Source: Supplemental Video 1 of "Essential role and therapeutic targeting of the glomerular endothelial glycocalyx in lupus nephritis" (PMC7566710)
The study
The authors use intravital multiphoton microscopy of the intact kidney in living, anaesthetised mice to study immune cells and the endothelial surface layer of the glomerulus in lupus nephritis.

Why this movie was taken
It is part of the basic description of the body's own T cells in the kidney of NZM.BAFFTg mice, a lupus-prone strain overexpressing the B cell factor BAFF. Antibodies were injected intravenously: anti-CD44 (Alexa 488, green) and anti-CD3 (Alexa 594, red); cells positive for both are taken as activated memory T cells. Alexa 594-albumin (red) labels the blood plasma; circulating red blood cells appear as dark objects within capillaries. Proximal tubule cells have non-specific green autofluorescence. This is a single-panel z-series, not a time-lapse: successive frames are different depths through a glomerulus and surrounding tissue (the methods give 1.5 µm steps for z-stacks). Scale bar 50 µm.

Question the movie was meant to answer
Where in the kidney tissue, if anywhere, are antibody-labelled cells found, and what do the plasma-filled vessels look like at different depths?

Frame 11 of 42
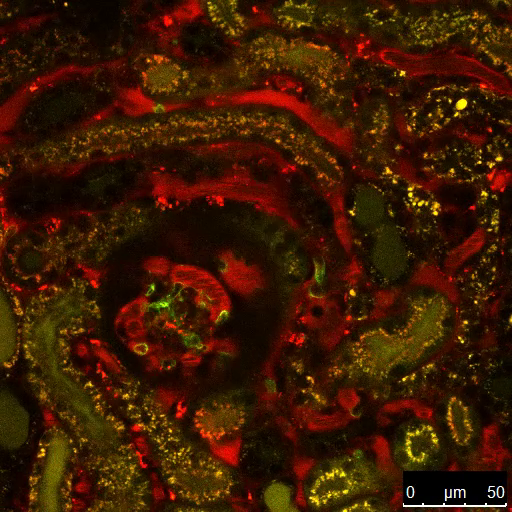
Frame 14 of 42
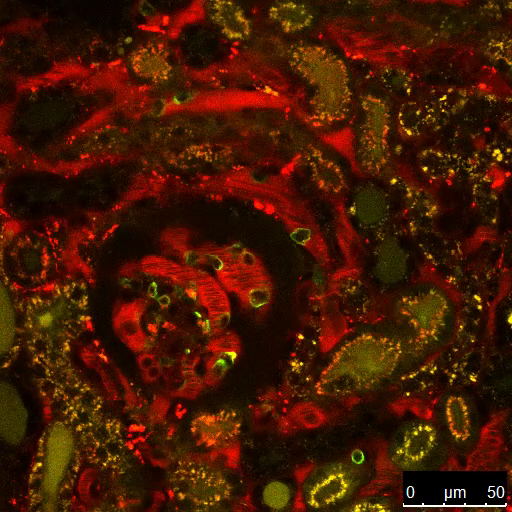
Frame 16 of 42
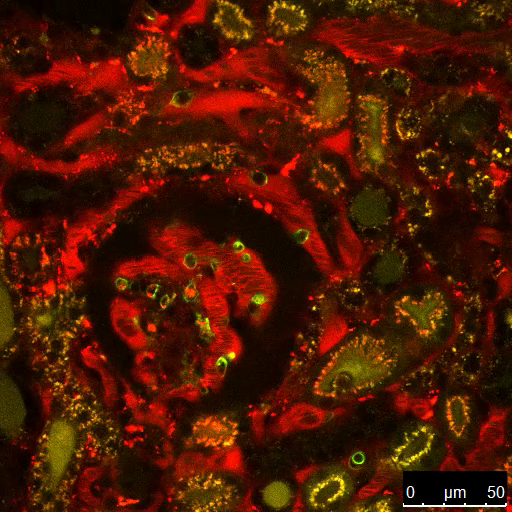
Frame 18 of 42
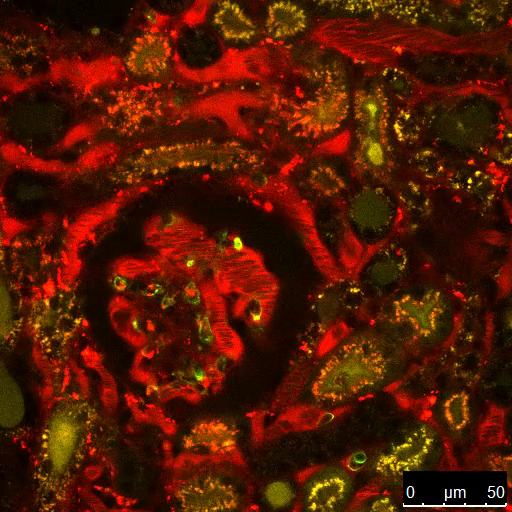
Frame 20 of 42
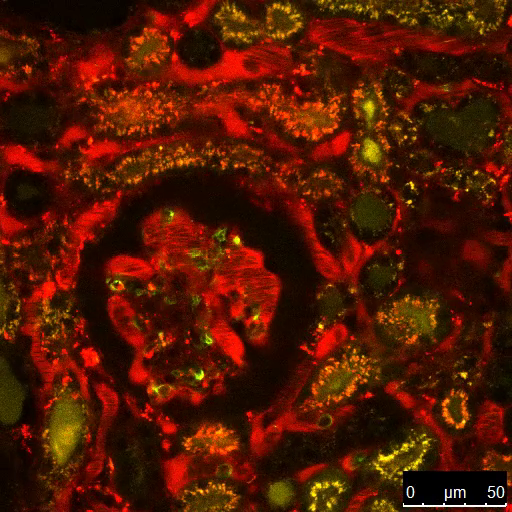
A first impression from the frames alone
CD44-rimmed cells enclose bright red-channel granules, suggesting label-eating myeloid cells among the supposed T cells. Seen: closed CD44 rims of leukocyte size contain compact red-channel bodies brighter than neighbouring plasma. One example is the ring at the tuft's lower-left edge in frames 8-11; others lie along the core in frames 16-20. Known: CD44 is carried by many leukocytes, and surface CD3 should give a rim, not large internal granules. Inference: some of these cells may be monocytes or macrophages that took up albumin or antibody, or T cells that internalised bound anti-CD3. If so, scoring double-positive objects would overcount memory T cells and miss a phagocyte population at the border of the poorly perfused core.

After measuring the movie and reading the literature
Some labelled kidney leukocytes show plasma-dye-like red clumps
In one lupus mouse kidney filter, about 4 of 13 clearly outlined CD44-labelled cells show a bright red clump inside the outline in at least one image plane; the clumps are probably swallowed albumin dye, which the paper's own legend reports for another movie, but neither the dye nor the cell type was tested in these cells.

First, what is missing. No myeloid marker, separately coloured anti-CD3 or albumin-only stack of this glomerulus exists in the files, so neither cargo nor cell identity can be settled here. The one population test found no excess of red bodies inside CD44 rims: 5 of 47 holes (10.6%) against 9.0% by chance, with poor sensitivity.

What is seen. About 4 of 13 clean closed CD44 rings in one glomerulus show a bright red body inside the outline in at least one plane; a fifth carries it on the rim; about eight, mostly in large plasma-filled loops, have none. Ring A is the clearest: about 7 µm wide, with an off-centre body about twice as bright as the rest of the cell and its plasma surroundings, almost unsaturated. Cell C has a larger body, partly at the display ceiling. Yet in all three cells profiled through depth, the red extends beyond the planes with a closed rim. Complete enclosure is therefore not shown; optical blur or a body touching the cell remain possible. Many red bodies have no rim.

What the bodies probably are. Their colour is far from tubule autofluorescence, but greener than plasma. Albumin is favoured because the pre-antibody image of a glomerulus from this strain already has red bodies, and Video 4, without anti-CD3, has them too. In Video 2 they are present from the first frame and do not climb while the CD44 label doubles. That frame already has faint rims, so it is not a true before-antibody control, and the bodies become greener later. Without albumin, red is mainly rims and crescents, with some compact spots. I put albumin at about 70%; internalised anti-CD3 remains the main rival.

What is untested. That the carriers are phagocytes is inference, about even odds. The scoring warning is reasonable: a red interior should not be read as CD3. Even rim redness is weak evidence in this movie, since lectin rims without anti-CD3 give a nearly similar ratio. How often miscounting happened is unknown; the authors' albumin-free overlap check and cytometry with about 5% macrophages argue that it is modest.

Novelty. The nearest paper is the source itself, whose Video 2 legend reports albumin uptake in circulating inflammatory cells. Glomerular patrolling monocytes and retention of non-T leukocytes are known. What is left is a small caveat: some CD44-rimmed cells in Video 1 show such bodies. Several figures, including Supp Fig 6, and Videos 3, 5 and 7 were not viewed.

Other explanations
Internalised or capped anti-CD3 in true T cells: about 15% as main source. For: TCR endocytosis after ligation is known (abstract); B2 looks like a rim cap; Supp Fig 4a has compact spots. Against: bodies without anti-CD3 and before antibody.
Antibody taken up through Fc receptors: about 5% as main source; may add the extra green. Same evidence against.
Albumin-rich plasma, platelet or clot material touching cells rather than inside: about 7% for A and C, higher for B1 and B2, since red continues beyond the rimmed planes and many bodies have no rim.
Autofluorescent lysosomes: about 3%; colour is far from tubule grains.
Cross-cut plasma capillary: unlikely for A and C (compact, off-centre, brighter than nearby plasma); possible in the frame 6-8 cluster.
Saturation/noise: rejected for A (0-3 saturated px over consecutive planes); C is partly at ceiling.

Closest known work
Nearest: PMC7566710 (source; opened in passages, figures as listed, supplement text): already reports albumin uptake by circulating inflammatory cells. Left as new: only that about 4 of 13 clean CD44 rings in Video 1 show a red body in-plane, and the caveat for scoring.
PMC5821889 (opened, passages): monocytes patrol glomerular capillaries, and patrolling monocytes internalise soluble blood material; it leaves imaging of uptake in the glomerulus to the future. No lupus, no albumin-loaded CD44+ cells.
PMC10909409 (opened, passages): monocytes and neutrophils are retained in mouse glomeruli regardless of hyaluronidase or anti-CD44; no albumin-laden cells in passages read.
PMC8765042 (opened, passages): same CD44/CD3 method in Alport mice, "almost complete overlap"; no albumin uptake in passages read.
PMC8995471 (opened, passages): anti-CD3 lowers surface TCR in lupus mice; no granule imaging in passages read.
PMC7265453 (abstract only): TCR endocytosis after ligation.

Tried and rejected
Hole-filling enrichment: no excess (10.6 vs 9.0%; 12.8 vs 13.1%), with poor sensitivity.
Depth profiles as proof of enclosure: failed in 3 of 3 cells, red runs past the rimmed planes.
Fixed-threshold red area in Video 2 fell 1559 to 336 px along with fading plasma; replaced by a relative threshold, which fluctuates 872-1532 px without a trend upward.
Rim red/green ratio as CD3 proof: main medians 0.73-1.13 against 0.63-0.73 on lectin rims in Video 4 without anti-CD3; nearly meeting, but display scaling and fluorophore differ, so neither CD3 nor bleed-through is proved.
Cross-movie body counts use guessed pixel sizes and different scaling; not used.

